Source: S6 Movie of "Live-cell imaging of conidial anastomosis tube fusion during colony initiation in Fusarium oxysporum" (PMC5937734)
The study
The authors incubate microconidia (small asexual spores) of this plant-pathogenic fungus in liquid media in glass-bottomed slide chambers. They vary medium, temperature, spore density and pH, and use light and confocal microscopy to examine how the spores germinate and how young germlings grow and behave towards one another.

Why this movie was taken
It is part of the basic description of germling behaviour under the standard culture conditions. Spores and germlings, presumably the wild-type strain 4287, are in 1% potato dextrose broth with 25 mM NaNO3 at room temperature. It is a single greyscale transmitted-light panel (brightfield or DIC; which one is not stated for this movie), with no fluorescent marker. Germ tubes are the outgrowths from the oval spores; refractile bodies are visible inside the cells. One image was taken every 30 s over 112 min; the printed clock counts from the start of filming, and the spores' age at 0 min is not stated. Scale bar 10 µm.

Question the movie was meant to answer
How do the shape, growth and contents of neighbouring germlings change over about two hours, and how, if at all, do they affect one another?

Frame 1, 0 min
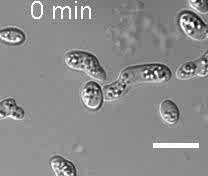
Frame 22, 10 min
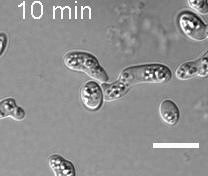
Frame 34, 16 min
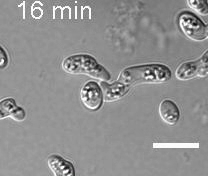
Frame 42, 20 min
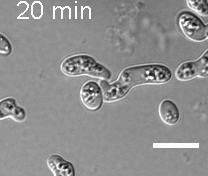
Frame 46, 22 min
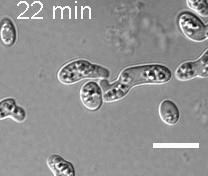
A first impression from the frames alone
Two adjacent germlings join by a short peg that becomes a continuous bridge. Seen: a rounded corner on the central germling's base sharpens by 10 min and is a peg by 20 min, beneath the curved germling's tapered tip. A notch and boundary are still present at 26 min, and one nearly smooth outline is present by 32 min and lasts to the end. Established: in other filamentous fungi, germlings fuse through short conidial anastomosis tubes. Inference: the boundary is lost within about 6 min by adhesion, local wall digestion and membrane merger. The peg forms from the old spore end and much closer to the neighbour than to the free tip, so it looks like a fusion tube rather than a second germ tube. A thin septum or tight adhesion is not excluded.

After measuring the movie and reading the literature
Two young fungal cells join through a bridge
A short peg grows from one young fungal cell to its neighbour and their outlines merge by about half an hour; this is a cell fusion the authors filmed and described themselves, and the film cannot show exactly when the inside opened.

Two neighbouring germlings join in this movie, one pair of one. A corner of the central germling becomes a peg by about 20 min, pressed against the underside of the curved germling's tip. The bright line between them weakens from about 110 grey levels at 18-22 min to 41 at 28 min and 19 at 32 min, and the outer notch disappears. No frame is duplicated, and the strong focus step at frame 101 comes long afterwards. The observation is confirmed.

What is not shown is when the inside opens. This movie has no cytoplasmic, wall or membrane marker. The first reader equates a smooth outline with membrane merger by 32 min; that does not follow. A faint ridge, 15-19 grey levels against 5-9 in the lumen nearby, remains near the old contact until about 40 min. Dark droplets enter the bridge from frame 59. Under one fixed rule, none of 11 detections up to frame 96 lies in the upper part of the bridge, against 4 of 10 later (p=0.035). But only 1 of 10 lies beyond the ridge itself (p=0.48), the cut was chosen after seeing the data, and no droplet could be followed across. My first tally was hand-picked and miscounted and is withdrawn. An inner barrier lasting until about 48-54 min is plausible, not established.

The curved germling meanwhile swivels by about 25 degrees, with a 1 um slip between frames 45 and 46 while a free spore stays still. A growing peg pushing its neighbour would do this; the cause is inferred. In S7 a tube appears between touching germlings as they separate, and S2 shows a similar bridge. In S9 and Fig 14, GFP fills an unlabelled partner within a minute. S1, without nitrate, is described as having no fusion; six frames were viewed.

The source paper reports this very event. Fig 7 and the S6 legend call it conidial anastomosis tube fusion, with attachment at 53 min, continuity at 54.0-54.5 min and droplets moving through. Displacement of germlings is described too. The only thing left is that contact and outline smoothing come over 20 min before the attachment time they state. In Neurospora, a protein that gathers at contact and remains until fusion is complete likewise separates these steps.

This is an ordinary, already published fusion. Wall and cytoplasmic markers in the same pair would settle when the barrier opens.

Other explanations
1. Cytoplasm already open at 30 min, droplets low by chance or held back: about 35%. For: small counts, p=0.48 at the ridge, and the authors note that CAT tips lack droplets. Against: 0 of 11 before against 4 of 10 after, above y=77, and a residual ridge.
2. Tight adhesion with a persistent cross-wall, no fusion: about 5%. It explains the ridge; strong droplets seen in both parts of the bridge could come separately from each cell. Against: the authors' identification and the GFP transfer in another pair.
3. Second germ tube passing under or over the neighbour: about 2%. The bridge shares one outline and never passes the neighbour.
4. Focus, drift or compression artefact: about 2% for the joining (focus step at frame 101 is far later), about 30% for the faint ridge.

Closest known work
PMC5937734 (source; opened): nearest; same pair, same event, same interpretation. What is left is only that contact and a smooth outline come before the stated attachment time.
PMC8780837 (opened, passages): same strain and medium, CAT induction, homing and fusion under calcium inhibitors; nothing on boundary timing.
PMC12561907 (opened, passages): Neurospora germlings; CSR-3 gathers when cells touch and remains as an expanding ring until fusion is complete, so contact and pore opening are separate steps there; different species, labelled protein.
PMC3271119 and PMC13075794 (listing only, not opened): CAT fusion in Colletotrichum; signalling before fusion in Neurospora.

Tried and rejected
The first droplet tally: withdrawn, as it was hand-picked and miscounted; replaced by the fixed rule of a check. Following single droplets across the contact plane: failed, positions jump between frames. Stage drift for the swivel: rejected. Bright line at the elbow after frame 100 as a cross-wall: not used, it appears with a focus step along the bridge edge. Which end of the central germling is the old spore: not decidable; the authors call the site the side of a germ-tube tip. A failed script was rerun.

